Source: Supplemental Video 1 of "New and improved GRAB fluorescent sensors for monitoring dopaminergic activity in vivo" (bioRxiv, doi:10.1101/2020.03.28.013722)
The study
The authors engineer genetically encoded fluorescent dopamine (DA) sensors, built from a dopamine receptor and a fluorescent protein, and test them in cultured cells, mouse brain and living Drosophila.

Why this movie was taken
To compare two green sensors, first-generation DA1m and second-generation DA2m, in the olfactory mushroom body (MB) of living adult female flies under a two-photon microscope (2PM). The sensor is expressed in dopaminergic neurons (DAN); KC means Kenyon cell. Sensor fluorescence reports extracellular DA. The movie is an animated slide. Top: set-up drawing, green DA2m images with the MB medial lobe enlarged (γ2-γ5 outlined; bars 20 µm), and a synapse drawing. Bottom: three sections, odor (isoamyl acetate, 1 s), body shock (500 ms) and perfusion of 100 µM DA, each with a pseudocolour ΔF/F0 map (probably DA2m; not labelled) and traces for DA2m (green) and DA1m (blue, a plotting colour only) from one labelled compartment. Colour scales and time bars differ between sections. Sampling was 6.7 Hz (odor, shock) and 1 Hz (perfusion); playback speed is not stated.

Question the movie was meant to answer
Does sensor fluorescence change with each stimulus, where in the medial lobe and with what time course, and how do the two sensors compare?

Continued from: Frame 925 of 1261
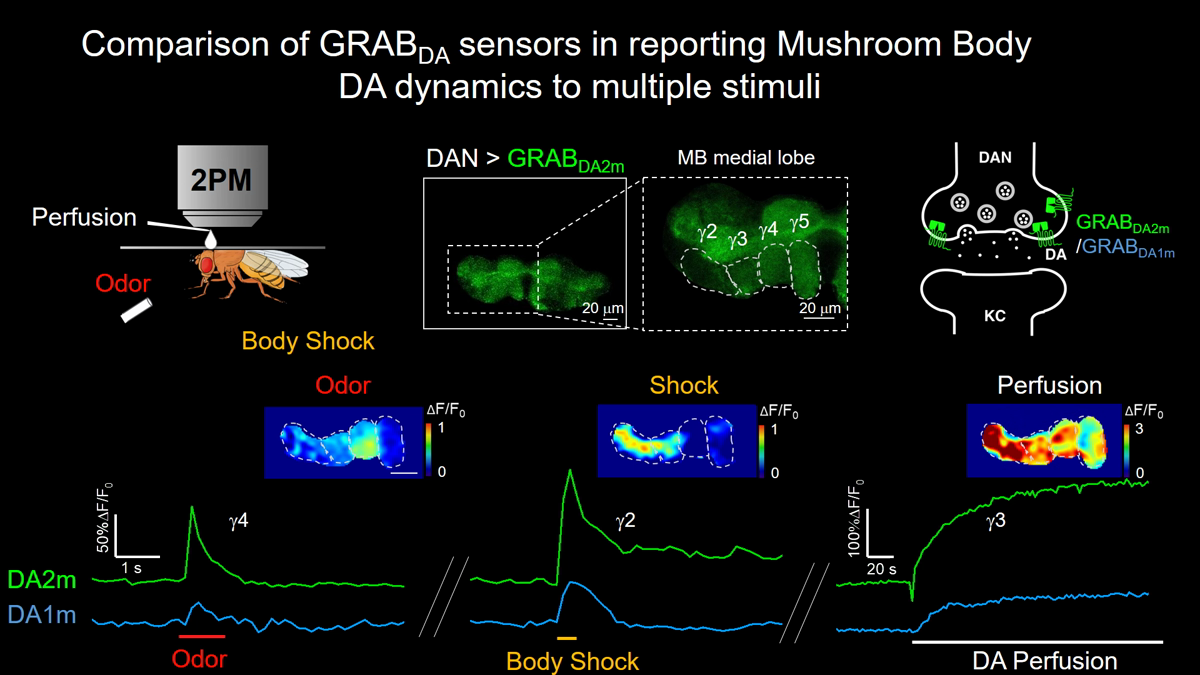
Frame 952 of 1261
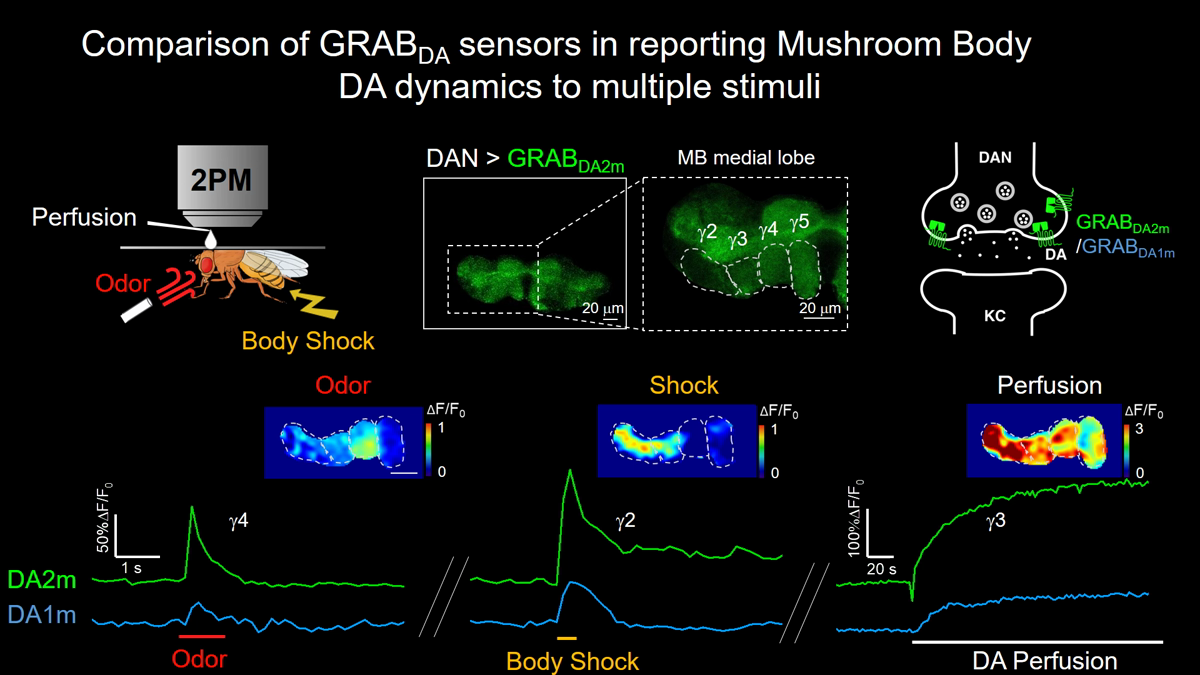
The lobe shows no new dopamine response: all three maps and every trace are unchanged, which confirms that these are held results. The odor plume and shock bolt are redrawn together, but no paired stimulation, and so no learning, was recorded here.

Side by side, the results separate where dopamine is released from where it can be detected. Odor favours γ4, with γ3 and γ2 weaker in the held image although γ2's signal outlasted γ4's in the running map. Shock favours γ2 and γ3 and leaves γ4 dark, whereas bath dopamine brightens all four. The selectivity therefore probably comes from which dopaminergic neurons each stimulus recruits. The evoked pulses also leave room to spare: γ2 stays below about 1 ΔF/F0 in the held shock map but exceeds 3 over much of its area in perfusion, and γ4 goes from about 0.45 with odor to about 2.5. Natural release therefore probably does not saturate DA2m, though brief peaks may be blunted by 6.7 Hz sampling. DA2m's advantage, roughly three- to fourfold, holds across all three stimuli.

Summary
Dopaminergic neurons supply the mushroom-body lobe in compartments, letting different stimuli deliver separate teaching signals along the same Kenyon-cell axons. Their membranes carry the sensor, so fluorescence reports dopamine just outside them. Times here come from the trace scale bars.

Both sensors were nearly flat for about 2 s before odor. DA2m in γ4 then peaked near 85-90% ΔF/F0 about 0.3 s after onset and was near baseline about 1 s later. In the map γ4 led, γ2 and γ3 joined, and γ2 stayed raised for several samples after γ4 had faded. Shock drove γ2 to about 130% by 0.3 s, with γ3 joining in the map. Most of that signal cleared within about 1.5 s, though DA2m kept a tail that drifted from 35-40% to about 27% by 5 s.

Perfused dopamine brightened all four compartments together. After some 50 s of baseline, DA2m in γ3 gained half its rise within 15-17 s and levelled near 200-205% over roughly 2.8 minutes. Brief pulses therefore probably reflect short release plus reuptake and diffusion, whereas continuous supply holds the signal up.

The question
Partly answered. Fluorescence clearly rises with each stimulus. The traces show fast pulses to odor (frames 238-358) and shock (499-622) and a slow, sustained rise to perfusion (757-925); the perfusion map begins to rise earlier, at 745-748. The maps show odor first and, in the held image, strongest in γ4, with a γ3 and longer γ2 signal (238-262, 403), shock in γ2 and γ3 (502-541, 661), and perfusion everywhere, lowest in γ5 (868-952).

DA2m exceeds DA1m about three- to fourfold: roughly 85-90 versus 23%, 130 versus 48%, and 200-205 versus 70-75%. Time courses are broadly similar except for DA2m's tail after shock.

Fly numbers, variability, no-dopamine controls and DA1m maps are absent, and each trace covers one compartment. Maps and traces are not perfectly aligned, by about ten seconds in perfusion. Reproducibility, kinetic differences and DA1m's spatial pattern therefore remain open.

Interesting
1. γ2 signal outlasted γ4 during odor (frames 241-262). γ4 peaked first and was gone by about 0.5 s, while γ2 still rose. A slower input, or neurons reporting the fly's reaction to the odor, could do this, but a tissue shift over γ2's dim baseline may enlarge it. I am confident of the order in this map, not the cause. Separately, each recording opened with a fading signal in γ2, including γ3 and γ4 before shock (166-187, 430-463), perhaps from imaging starting. Track leg movement, co-image a dopamine-insensitive red protein, and start imaging long before the stimulus.

2. γ4 dopamine fell while odor continued (frames 241-265). The signal may mark odor arrival, through sensory adaptation or autoreceptor braking. I am confident of the fall, not the cause. Vary odor duration, image Kenyon-cell and dopaminergic-neuron calcium together, and knock down the D2-like autoreceptor; transporter mutants would test reuptake's share.

3. DA2m, but not DA1m, stayed raised after shock (frames 541-643). Low lingering dopamine is possible, but the map lacked a matching γ2 rise, so movement or averaging is equally plausible. Confidence is low. Compare single trials within each fly, block the sensor with a D2 antagonist, and co-image a dopamine-insensitive red protein.

